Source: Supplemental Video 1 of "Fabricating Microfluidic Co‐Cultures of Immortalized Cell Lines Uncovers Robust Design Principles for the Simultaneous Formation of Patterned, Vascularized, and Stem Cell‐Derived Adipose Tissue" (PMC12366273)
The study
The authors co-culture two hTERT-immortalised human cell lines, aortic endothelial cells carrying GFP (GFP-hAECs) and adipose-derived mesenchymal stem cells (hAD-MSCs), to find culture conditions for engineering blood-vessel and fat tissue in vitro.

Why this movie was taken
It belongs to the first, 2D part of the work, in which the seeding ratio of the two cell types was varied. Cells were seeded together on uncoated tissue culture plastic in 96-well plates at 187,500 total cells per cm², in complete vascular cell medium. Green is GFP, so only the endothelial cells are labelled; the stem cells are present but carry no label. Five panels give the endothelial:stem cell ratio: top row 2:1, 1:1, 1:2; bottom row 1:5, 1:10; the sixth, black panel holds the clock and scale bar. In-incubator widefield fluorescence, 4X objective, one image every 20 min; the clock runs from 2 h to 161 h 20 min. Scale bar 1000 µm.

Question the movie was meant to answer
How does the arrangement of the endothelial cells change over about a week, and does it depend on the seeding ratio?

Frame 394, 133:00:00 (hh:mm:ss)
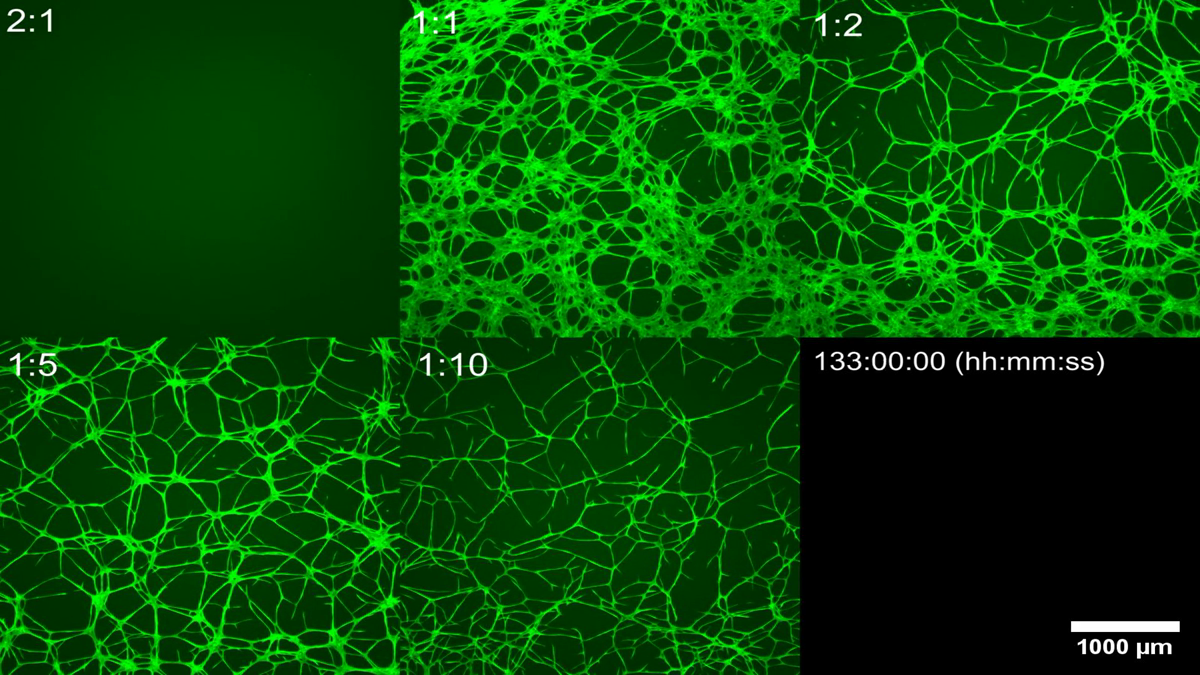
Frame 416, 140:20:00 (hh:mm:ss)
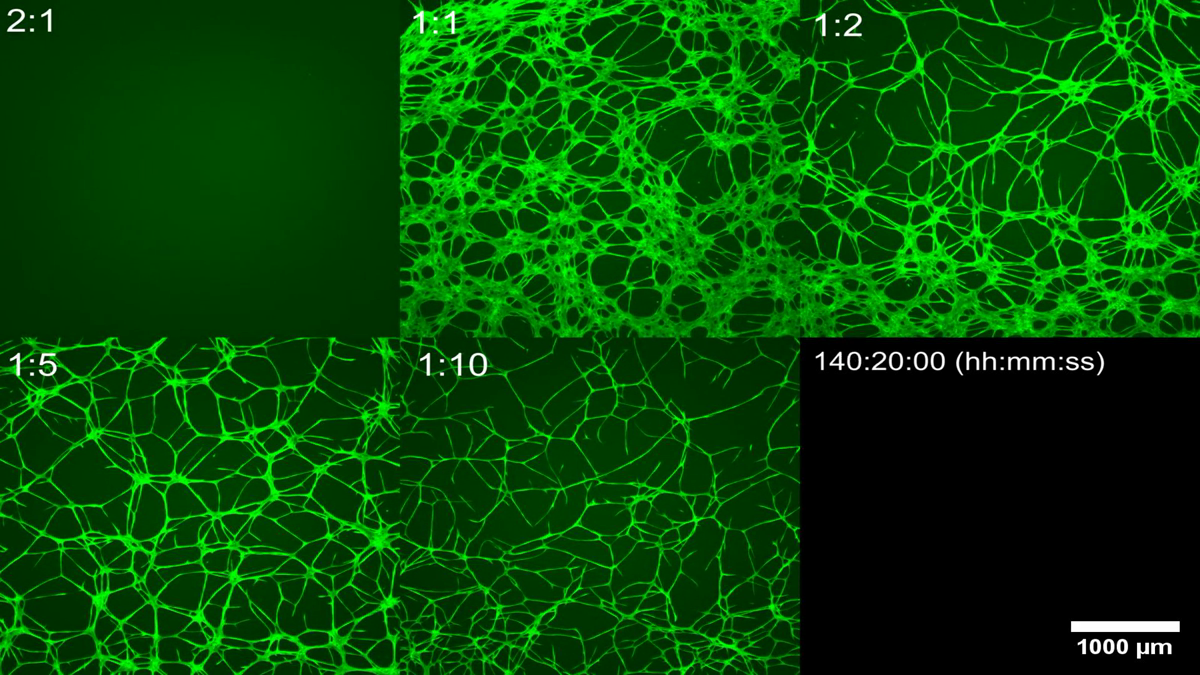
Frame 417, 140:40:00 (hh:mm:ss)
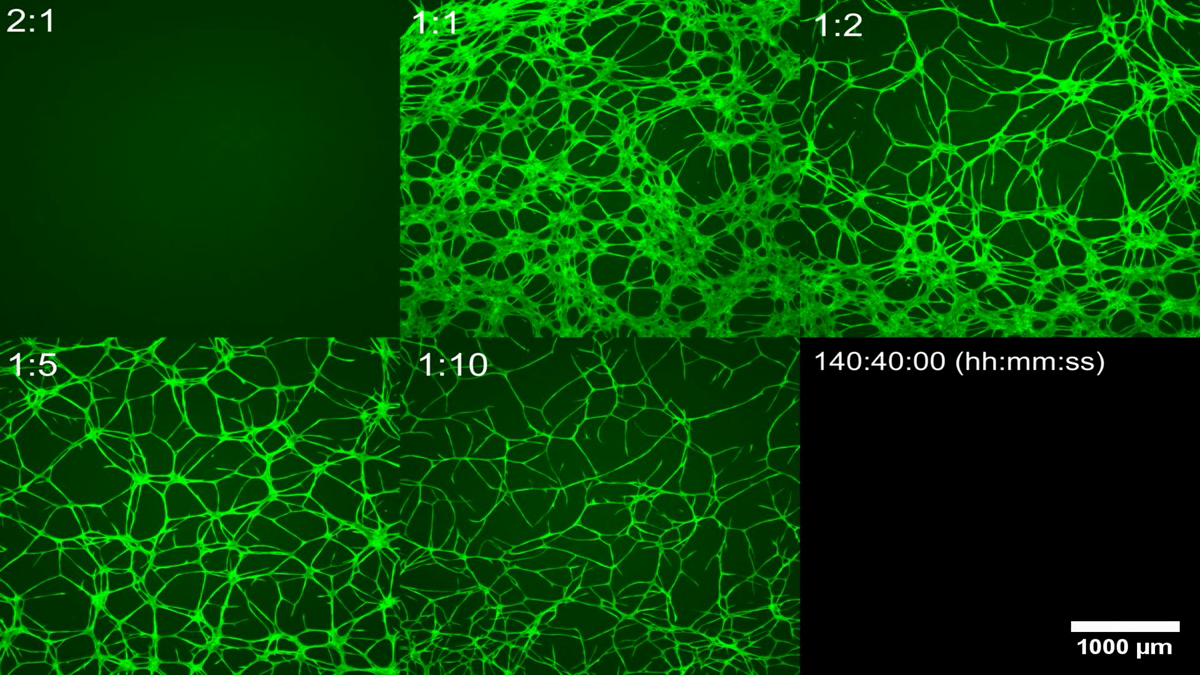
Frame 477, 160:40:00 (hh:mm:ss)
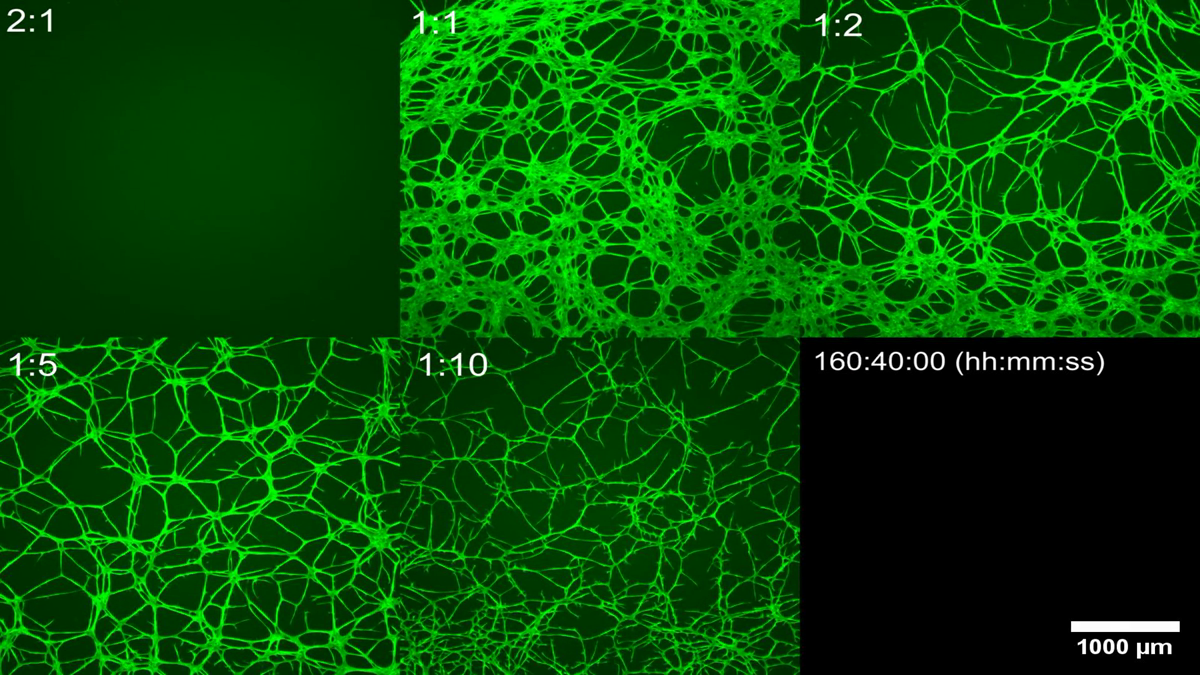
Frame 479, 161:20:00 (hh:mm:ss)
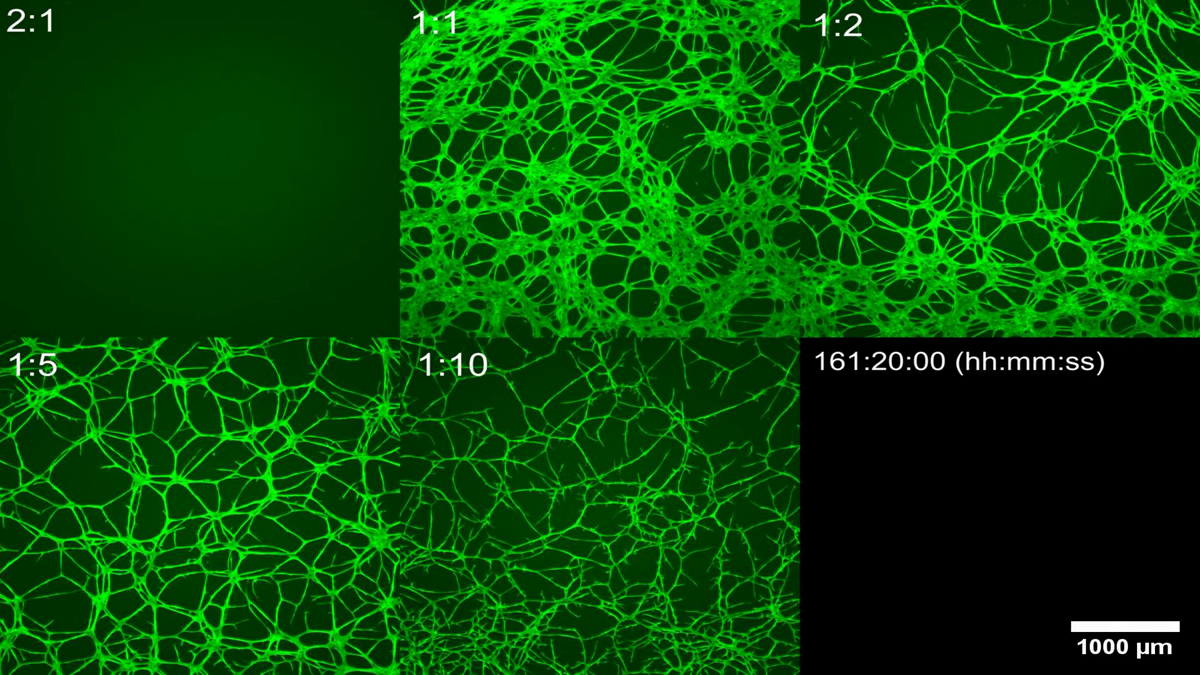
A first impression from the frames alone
Smooth cords become jagged with free-ended spurs late in the sparsest well. Seen: cords are smooth at about 152 h and by 156 to 161 h carry many short side spurs, with only a few similar spurs at 1:5. The change starts roughly 11 h after the third disturbance, and earlier disturbances produced no comparable roughening. Possible causes are sprouting or tip-cell activation where each endothelial cell has most stem cells around it, division, loss of tension that lets cords buckle, or displacement by contracting stem cells. A late, ratio-dependent change of behaviour is not explained by the assembly and coarsening seen before.

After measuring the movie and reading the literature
Late side sprouts in the sparsest vessel culture
In the one filmed culture with the fewest endothelial cells, smooth vessel-like cords grow many short side spurs in the last ten hours of the week; the paper already reports this as late angiogenesis-like sprouting.

In the single filmed 1:10 well the endothelial cords are smooth until about 150 h and carry many short free-ended side spurs by 161 h 20 min. This is real. The spurs can be followed as they leave smooth cord and lengthen. Short side branches rise from 244 to 332 between frames 452 and 479, against 184 to 195 at 1:5 and 253 to 241 at 1:2, and the 1:10 rise holds at three detection thresholds. Cord width and background hold steady. With one well per ratio, the movie alone cannot prove dependence on ratio; the paper's three replicas support a late rise at 1:10.

The first reader's contrast with earlier times is wrong. A larger wave of outgrowth ran at about 107-127 h and then quietened (28, 98, 18, then 70 new pieces per 6 h). Per length of cord, side branches at the end only regain their earlier density, and endpoints per length do not change. The late episode is distinctive to the eye for many short spurs starting together on smooth cords, not because it is the first.

What is seen is attached GFP-positive outgrowth. The best explanation is angiogenesis-like side sprouting into open stroma; some earlier outgrowths became long branches that joined neighbours. Buckling fits poorly because cords stay in place. Decline fits poorly because gains outnumber losses (64 to 9), though brightness falls slightly. Untested are whether spurs are multicellular, what triggers them, and whether sparse endothelium or abundant stem cells matter.

The source paper already reports this. It describes angiogenic-like sprouting at 1:10 from day 4 to day 7, and the legend of Figure S4 contrasts 'no spine' at 96 h with 'short spines' at 162 h. Figure 1A.v shows the spiny network and Figure 1D the rise. The authors call it angiogenesis toward vacant space and note its absence in 3D. The other two movies are 3D at 1:1, so they are no test of replication. I read the supplementary legends but could not see the images.

What remains is the uneven time course. After 2 of 3 image jumps (92 h and 140 h) outgrowth was low and rose over 12-15 h. The first jump, at 47 h, does not clearly fit: outgrowth crept up more than 20 h later and stayed high until the next jump. The Methods give no 2D exchange schedule, and the replicate mean shows no obvious dips. I therefore give feeding-gated sprouting a low probability. Staggered feeding of replicate wells would test it. The listed finding is confirmed and already published with this movie.

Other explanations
1. Focus/contrast artefact (~2%): against, steady width and background, spurs trackable, other wells unchanged, three thresholds agree.
2. Loss of tension/buckling (~5%): cords should go wavy; instead processes emerge while cords stay put. Tension was not measured.
3. Early decline, retraction fibres or blebbing (~8%): against, 9 lost pieces vs 64 gained in the last 6 h, and the paper reports no phototoxicity signs. For: slight fall in brightness and gradient.
4. Division supplying cells: cannot tell at 4X.
5. Displacement by contracting stem cells: unlabelled, untested.
6. Handling or medium exchange as the trigger: image jumps at f138, f272, f417. After 2 of 3 jumps (f272, f417) outgrowth is low and rises over about 12-15 h. Against: after f138 it only creeps up, from about 30-40 to 50-70, more than 20 h later, and stays high until f272; the trough may be suppression or displacement by handling rather than later stimulation. No exchange schedule is given for 2D, so the jumps being exchanges is itself inferred.

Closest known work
Nearest: PMC12366273 (the source, opened) reports the same spines, ratio and timing; what is left is only the finer time course in one well.
PMC3951467 (opened, passages): 2D HUVEC on supportive cells; endothelial density and VEGF/PDGF change network amount. Same: 2D co-culture, density dependence. Differs: no late spines or time-lapse in the passages read.
PMC8861308 (opened, passages): GFP-HUVEC with ASC/BMSC in 3D chips at 5:1; no late-spine observation in the passages read.
PMC9795717, PMC9754269, PMC5853748: abstract openings only; MSC-supported sprouting in other formats.

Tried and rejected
Endpoints per cord length did not show the change (32-34 per 1000 px); free cord ends dominate. Gradient and Laplacian measures did not isolate spurs and fell slightly. The feeding-pulse idea was retested with brightness-normalised masks at three thresholds and from f141: the lulls and waves survive, but outgrowth was already 50-70 pieces per 6 h at f207-272, long after the first jump, so a clean pulse per disturbance is not supported. 1:5 has a small rise of its own late (9 at f435, 28 at f471, 16 at f479) that is not sustained; 1:2 peaks after jumps, with losses of the same size (47 new, 36 lost), i.e. displacement. Windows crossing f138, f272 or f417 are unreliable. The new-piece detector also counts cord elongation, so it is not specific to spurs. Figure S4 image request failed. Five literature searches found no closer match.

